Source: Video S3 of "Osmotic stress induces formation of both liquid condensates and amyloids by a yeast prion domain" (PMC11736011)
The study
The authors express fluorescently tagged pieces of the translation release factor Sup35 in budding yeast (Saccharomyces cerevisiae), expose the cells to high salt or other osmotic stressors, and examine the assemblies by microscopy and biochemistry.

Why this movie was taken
It is a photobleaching (FRAP) recording of puncta in living cells. The cells carry no pre-existing prions ([psi- pin-]) and overproduce Sup35NM (prion domain plus middle domain) fused to GFP, after 24 h with 100 µM CuSO4. They were then kept in 1 M KCl for 1 h according to the video caption (the figure legend says 30 min). Single panel, greyscale; brightness is GFP, which reports where Sup35NM is. Confocal, 63× objective, 488 nm excitation. Twenty frames precede a one-frame, high-power point bleach; 400 follow, one per 0.518 s, about 3.6 min in all. The file repeats frames. No clock or scale bar is noted.

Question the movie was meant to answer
What happens to the fluorescence at the bleached spot over time after bleaching?

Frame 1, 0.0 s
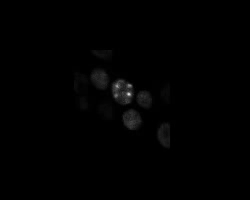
Each yeast cell here overproduces Sup35NM-GFP, the prion and middle domains of translation release factor Sup35, without the C-terminal domain that acts in termination. The glutamine/asparagine-rich N domain can self-associate, while the highly charged M domain helps keep the protein soluble. In [psi- pin-] cells no existing prion templates amyloid, so Sup35NM would normally stay largely diffuse. In 1 M KCl, water leaves the cell and the cytoplasm becomes more crowded, which probably favours assembly.

Only the central cell shows obvious assemblies in this plane: Sup35NM is concentrated in about four peripheral puncta, one compact and much brighter than the rest, above a dimmer cytoplasmic pool. The darker rounded areas between them are probably vacuoles, which exclude the protein and crowd it toward the cortex. Neighbouring cells hold dim, nearly even Sup35NM, so assembly differs from cell to cell, perhaps with expression level or stress response.

A still image cannot tell a fluid condensate from a gel or an amyloid-like aggregate. Bleaching a punctum, probably the brightest, will test this: if its molecules exchange with the unbleached pool, fluorescence should return; if they are locked in place, the spot should stay dark.

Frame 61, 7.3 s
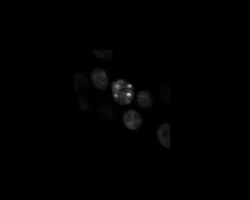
The four Sup35NM assemblies hold their places at the edge of the cell, and none fuses, splits or dissolves. This is the pre-bleach baseline: no punctum has suddenly gone dark, and imaging alone causes no obvious fading, so a later abrupt loss at one spot can be credited to the bleach pulse.

The brightest punctum starts compact and looks broader and uneven from about 2.4 s, while staying the brightest. It may be rocking slightly through the focal plane, or may be two closely packed assemblies, but at this resolution the change doesn't show that it is fluid. Staying put is equally ambiguous: a large body in salt-crowded cytoplasm, perhaps wedged against organelles or tethered, would barely move even if its molecules exchanged freely.

The dark areas between the puncta do not keep a steady outline, so my vacuole reading is less secure. Neighbouring cells remain diffuse.

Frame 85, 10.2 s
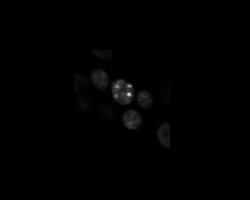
Sup35NM remains concentrated in the same four peripheral assemblies of the central cell, with no fusion, splitting or dispersal, so the pre-bleach state is stable on the scale of seconds. The brightest assembly, uneven at 7.3 s, looks compact again by about 9.7 s without shifting or fading. That reversal weakens my suggestion of two closely packed bodies: slight motion through the focal plane or detection noise explains it better than real remodelling, and it still says nothing about whether the assembly is fluid.

No spot has been bleached yet. With twenty baseline frames at 0.518 s each, the pulse should come almost immediately, so this is effectively the reference for judging recovery. The cytoplasmic Sup35NM around the puncta is still fluorescent and could supply unbleached molecules, if those in the assembly can exchange with it. Neighbouring cells still keep their Sup35NM mostly diffuse, and faint, changing mottling in them is not convincing evidence of new assembly.

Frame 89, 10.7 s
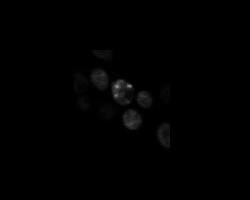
The bleach pulse has destroyed the GFP signal of the brightest Sup35NM assembly, which falls within one frame from the brightest object in the cell to about the level of the darkened cytoplasm around it. The protein is presumably still there but now invisible. The other three assemblies remain in place and the neighbouring cells keep their brightness, so this is neither dissolution nor a focus shift.

The loss reaches beyond the assembly: cytoplasm on that side of the cell also darkens, and the nearest assembly looks somewhat dimmer. The light cone probably hit some of this directly, while soluble Sup35NM diffusing through the spot during the pulse would spread the loss. The bright pool available for exchange is therefore smaller, so even a fully mobile assembly might not regain its original brightness.

No refilling is visible in these first fractions of a second, which rules out only extremely fast exchange. The unbleached assemblies now serve as internal references.

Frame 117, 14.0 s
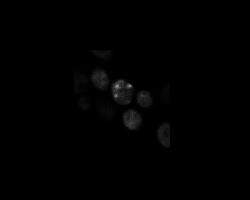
Soluble Sup35NM is refilling the hole left by the pulse from its immediate surroundings, but the cell as a whole is not remixing yet. The spot and the cytoplasm right around it begin almost black and brighten together, from about 6% to 12% of the spot's original brightness by 14.0 s. Diffusion over a short distance explains this best: new synthesis and GFP maturation are far too slow.

Across the cell almost nothing has evened out: cytoplasm on the bleached side stays near 60% of the brightness of the far side, which has barely dimmed. Both sides were about equally bright before the pulse, so this contrast is bleached protein that has not yet dispersed, rather than a vacuole thinning one side.

No punctum stands out above its surroundings at the bleached site. Only about 3 s have passed and bright protein is scarce locally, so the missing punctum could reflect poor supply as well as slow exchange.

The other three assemblies keep their places and stay bright; their small changes in shape are within frame-to-frame flicker.

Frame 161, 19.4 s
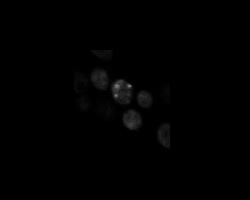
Unbleached Sup35NM is already entering the bleached assembly. The site draws above its surroundings from about 16 s and keeps rising, reaching about a quarter of its original brightness by 19.4 s, some 9 s after the pulse. In single views it is only a faint patch that comes and goes against the mottling, but the steady climb at the same site marks recovery rather than noise.

The cytoplasm has still hardly remixed: the bleached side has gained only slightly and remains about a third dimmer than the far side. The assembly is therefore collecting bright molecules faster than the surrounding cytoplasm is being resupplied, which fits protein being concentrated there, and suggests that slow transport through salt-crowded cytoplasm may limit supply.

The unbleached assembly on the same side has lost about 15% of its pre-pulse brightness, while neighbouring cells have lost only a percent or two. The loss comes mostly after the pulse, so it is probably trading bright molecules for bleached ones from the depleted cytoplasm beside it. The two far-side assemblies show no clear loss yet.

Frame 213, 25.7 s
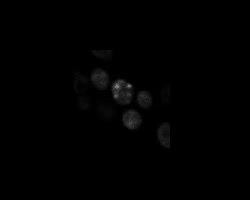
Sup35NM-GFP keeps re-entering the bleached assembly. A faint punctum stays above the surrounding cytoplasm from about 22.5 s to 25.7 s, reaching about a third of its original brightness and twice that of the nearby cytoplasm.

The signal is concentrated, so diffusion of soluble protein alone does not explain it: the bleached assembly persists and is capturing unbleached molecules. At least some of its Sup35NM is therefore exchangeable, which argues against a wholly locked aggregate. The cell's total fluorescence does not rise meanwhile, so redistribution explains the gain better than bleached GFP regaining fluorescence. After about 15 s the punctum is still far dimmer than its unbleached neighbours, because exchange is slow, supply is depleted or part of the protein is immobile.

The far-side assembly nearest the bleached end of the cell has also begun to dim, by about a tenth over the last few seconds, after holding steady until about 20 s. The same-side assembly dimmed earlier. The assembly beside the most depleted cytoplasm thus faded first, as expected if bleached molecules spread through the cell and enter unbleached assemblies.

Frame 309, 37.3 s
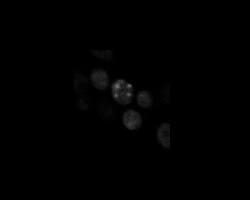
Sup35NM-GFP keeps moving into the bleached assembly, so recovery is now clear: the punctum brightens steadily from 25.7 s and at 37.3 s nearly matches the dimmest unbleached assembly, at about 45% of its own original brightness. It refills in place, with no other assembly moving in or fusing with it. So steady a rise makes a brief focus shift unlikely.

The unbleached assemblies are losing signal as the bleached one gains it. The one on the same side is down by nearly 30% from before the pulse and the other two by about 10-15%, while neighbouring cells, imaged equally, have faded by only about 4%. The assemblies are therefore probably exchanging bright Sup35NM for bleached molecules through the shared cytoplasm.

Half of the first half-minute's supply problem is visible too: cytoplasm on the bleached side is still about 30% dimmer than on the far side. Recovery over tens of seconds argues against a locked amyloid, but since the cytoplasm is itself remixing slowly, the rate may reflect slow delivery as much as a viscous or gel-like interior. The depleted bright pool also prevents reading the remaining deficit directly as an immobile fraction.

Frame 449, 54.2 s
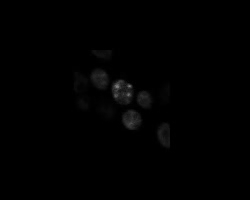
Sup35NM-GFP keeps accumulating in the bleached assembly, but more slowly: the gain between 37.3 and 54.2 s is modest. It passes the dimmest unbleached assembly at about 41 s and draws level with its same-side neighbour at about 44 s, so by 54.2 s it is level with or slightly above that neighbour and at about half its original brightness. Slowing is expected as bright and bleached molecules near exchange balance, though a less mobile fraction could also contribute.

The same-side assembly has stopped dimming, at about 70% of its pre-pulse level, while the dimmest assembly continues to fade, now by a fifth. Neighbouring cells have lost only about 5%, so these are lasting exchange losses rather than flicker or focus. The assembly beside the bleached zone reaching its floor first fits bleached protein spreading outward from there.

The far-side cytoplasm remains brighter, but the gap is closing from both ends as that side slowly dims and the bleached side brightens. The two sides matched before the pulse, so Sup35NM is crossing the cytoplasm very slowly. NM-GFP in energy-depleted yeast without this salt evened out within about 6 s [PMC10526957]. Slow supply is therefore a serious candidate for what limits the refill.

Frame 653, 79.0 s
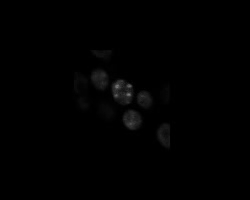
The bleached assembly is still taking up Sup35NM-GFP, so the slowing at 54.2 s was not yet a plateau. It stands clearly above its same-side neighbour by about 62-67 s, and at 79.0 s, about 68 s after the pulse, it is about a fifth brighter than that neighbour and close to the brightest unbleached assembly, at nearly 60% of its original brightness.

This assembly was the brightest before the pulse, and it is regaining rank. That is what exchange predicts: as bright and bleached molecules mix through the shared pool, each assembly's fluorescence should come to reflect how much Sup35NM it holds. A substantial share of its protein is therefore mobile, which further weakens a locked, amyloid-like state.

The assembly remains well below its original brightness, but so do its companions below theirs: they have lost roughly 15-30%, against about 5% in neighbouring cells. Pool depletion therefore explains part of the deficit. The far-side cytoplasm is still slightly brighter than the bleached side, so mixing is unfinished. All four assemblies stay in place without fusing.

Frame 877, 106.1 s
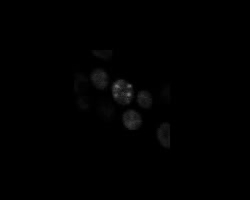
The bleached assembly is still gaining Sup35NM-GFP, slowly: between 88 and 106.1 s it rises by several percent, to a little over 60% of its original brightness, hidden in single views by flicker of similar size. It overtakes the brightest unbleached assembly at about 94 s, and by 106.1 s, about 95 s after the pulse, it is more often than not the brightest punctum. Regaining its rank supports a largely mobile assembly rather than a locked amyloid.

The unbleached assemblies have settled near or below four fifths of their pre-pulse brightness, and the dimmest has lost about a quarter, though it is still twice as bright as its cytoplasm. Neighbouring cells, which cannot share protein with this one, have faded by only about 6-8%, so imaging explains a minor part of this and exchange the rest. The two sides of the cytoplasm now differ by less than a tenth, so the supply gradient that probably slowed recovery has nearly gone.

All four assemblies keep their places, without fusing or dissolving, so molecules turn over while the bodies persist.

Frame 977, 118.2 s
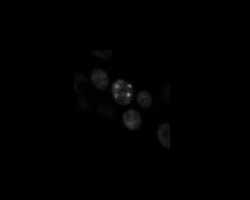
The bleached assembly still has a small net gain of Sup35NM-GFP, about 107 s after the pulse. It is the brightest punctum in most views from 108 s onward, where before it was often only level with others. Its unbleached companions and the neighbouring cells do not brighten alongside it, so a change in illumination or detection is unlikely. The slow phase of exchange could reflect the last of the remixing across the cytoplasm, whose two sides are not quite even, or more tightly bound or deeper molecules in the assembly.

The especially sharp peak at 118.2 s shouldn't be read as a jump in recovery or as compaction, because this assembly also flickered between compact and broad before the bleach. The dimmest assembly varies in shape and contrast without a lasting trend, so it isn't convincingly dissolving. All four keep their places, so the gain comes from molecular exchange, not fusion.

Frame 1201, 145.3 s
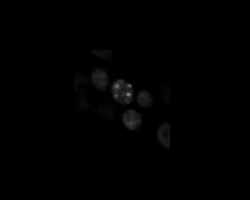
The bleached assembly is close to balance with the shared Sup35NM pool: from 118.2 to 145.3 s, about 135 s after the pulse, it stays the brightest punctum and gains only about 3%, to roughly two thirds of its original brightness. Its peak alternates between sharp and broad, as before the bleach, so these shapes aren't evidence of fluid remodelling.

The near-level signal does not mean that molecules have stopped moving. At exchange balance, Sup35NM enters and leaves at equal rates, which FRAP cannot see. The soluble pool is reaching the same state: far-side and bleached-side cytoplasm are now almost equally bright, as they were before the pulse. The unbleached assemblies are steady or slightly dimmer, and all four remain separate and in place.

A faint patch near the cortex beyond the bleached assembly, distinct again at 145.3 s, is not a new assembly. Sup35NM was already slightly concentrated there before the pulse; the patch faded into its surroundings by about 35 s and has since regained its contrast, so it is probably a small enrichment that also exchanges with the pool.

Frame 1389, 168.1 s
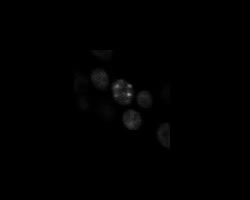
The bleached assembly stays at its apparent exchange balance with the shared Sup35NM pool: through 168.1 s, about 157 s after the pulse, it remains the brightest punctum in every view, with no change beyond flicker since 145.3 s. It holds at about 68% of its original brightness. The two sides of the cytoplasm have now become equal, so the pool that feeds it is also mixed.

The faint cortical patch beyond it keeps the same weak contrast it had before the pulse, so it is neither growing into a new assembly nor dispersing, although it is hard to pick out in the noisy view at 168.1 s. The dimmest assembly is blurred at 168.1 s, but it has sharpened and blurred before, so this isn't evidence of dissolution.

All four assemblies stay separate and in place. Without fusion or rounding to judge by, the movie supports molecular exchange but cannot separate a viscous liquid from a dynamic gel.

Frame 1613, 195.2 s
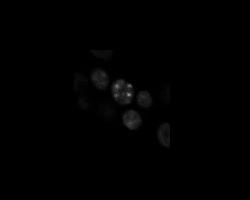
The Sup35NM assemblies did not visibly change: the bleached one holds its exchange balance through 195.2 s, about 184 s after the pulse, and is still the brightest punctum. It looks marginally dimmer in the last view, but no more than its usual flicker. A level signal for about 50 s, with cytoplasm equally bright on both sides of the cell, makes a substantial hidden slow recovery less likely. The remaining deficit should not be read as an immobile fraction, because two of the three unbleached assemblies are down by a similar share, about a third, and the other by about a quarter.

The dimmest assembly sharpens, blurs and sharpens again at the same site, which supports the earlier view that it is not dissolving. The brightness ranking of the four also holds, so the larger assemblies are not visibly growing at the expense of the smaller ones. Liquid droplets can coarsen this way, but three minutes in a crowded cytoplasm is probably too short for its absence to argue against fluidity.

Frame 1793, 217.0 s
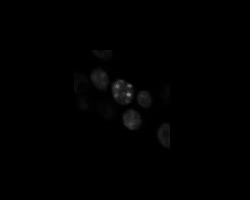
The bleached assembly ends the recording, about 206 s after the pulse, still balanced with the shared Sup35NM pool: it remains the brightest punctum throughout, with no lasting net gain, while its peak alternates between sharp and broad as it did before the bleach. The dimmest assembly is fainter at 213.4 s but visible again at 217.0 s, so it has not dissolved, and all four keep their places.

The fluorescence returned over tens of seconds to about two thirds of its original level, and pool depletion can account for most or all of the missing third. The pulse removed about 27% of the cell's fluorescence, and that total has not recovered. The three assemblies that were never bleached have fallen to about 67, 68 and 77% of their own pre-pulse brightness, the cytoplasm to about 75%, and neighbouring cells only to about 91%. The bleached assembly, at about 67%, has thus regained the same share as its companions, and was about 1.4 to 1.8 times as bright as they were before the pulse and 1.2 to 1.8 times at the end. Most of its Sup35NM is therefore exchangeable, which argues strongly against a locked amyloid. A small slow fraction remains possible, but the movie gives no positive evidence for one.

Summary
Sup35NM-GFP divides between a soluble cytoplasmic pool and four peripheral assemblies in one salt-stressed yeast cell, while neighbouring cells keep it mostly diffuse. Crowding as water leaves the cell probably favours assembly, but the movie has no unstressed comparison. The assemblies stayed stable until the pulse at about 10.5 s, which erased the brightest one's signal, darkened cytoplasm on its side and removed about 27% of the cell's fluorescence. The site rose above its surroundings from about 16 s, passed the dimmest unbleached assembly at about 41 s, its same-side neighbour at about 44 s and the brightest at about 94 s. It then levelled off at about two thirds of its original brightness. Meanwhile the three unbleached assemblies lost about a quarter to a third of theirs, against about 9% in neighbouring cells, and the far-side cytoplasm dimmed as the bleached side brightened until they matched at about 160 s. No assembly moved in or fused, so Sup35NM molecules entered from the cytoplasm while the body persisted. The cell's assemblies therefore behave as dynamic structures that share one slowly mixing pool.

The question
Fluorescence at the bleached spot falls abruptly to about 6% of its original level, then returns gradually. It regains half of its eventual gain about 18 s after the pulse and nine tenths by about 85 s, then creeps up to a plateau near 67%, reached roughly 130-150 s after the pulse. Unbleached assemblies in the same cell end at 67-77% of their own starting levels, so the missing third mostly reflects GFP destroyed by the pulse and some imaging fade, rather than a large immobile fraction. Recovery relative to the available pool is close to complete, though flicker leaves room for a small slow fraction. In the paper's companion recording of [PSI+] amyloid aggregates, the bleached aggregate regained only about a tenth and the brightest unbleached aggregate in the same cell lost about as little. The movie argues strongly against a locked amyloid but cannot separate a liquid from a dynamic gel. This is one punctum in one cell.

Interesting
1. Only one cell shows clear puncta, although its neighbours' diffuse Sup35NM is not obviously much dimmer than its cytoplasm. Assembly could depend on cell age, cytoplasmic pH or nucleation as well as expression. The difference is clear in this plane; the cause is a guess. Z-stacks with a pH sensor and total GFP per cell would test it.

2. The cytoplasm evens out more slowly than the assembly refills: the difference between its two sides, absent before the pulse, decays over about a minute and vanishes only after about two and a half. NM-GFP in energy-depleted yeast, without this salt, evened out within about 6 s [PMC10526957], and 0.8 M NaCl slowed diffusion of another yeast protein, Hog1, about 25-fold [PMC3835318]. Salt-crowded cytoplasm, or soluble Sup35NM held in clusters too small to resolve, could explain this, so slow supply may limit the refill. The slow mixing is clear; its cause is a guess. Bleaching plain cytoplasm with and without salt, and half-bleaching a large assembly, would separate supply from internal mixing.

3. All four assemblies keep their peripheral sites for 3.6 min while exchanging most of their protein, and the bleached one regains its rank. They could be tethered to the cortex or organelles, or simply be too large to move in crowded cytoplasm. Their fixed position is clear; tethering is speculative. Co-imaging vacuole, ER and actin markers, then disrupting actin, would test it.

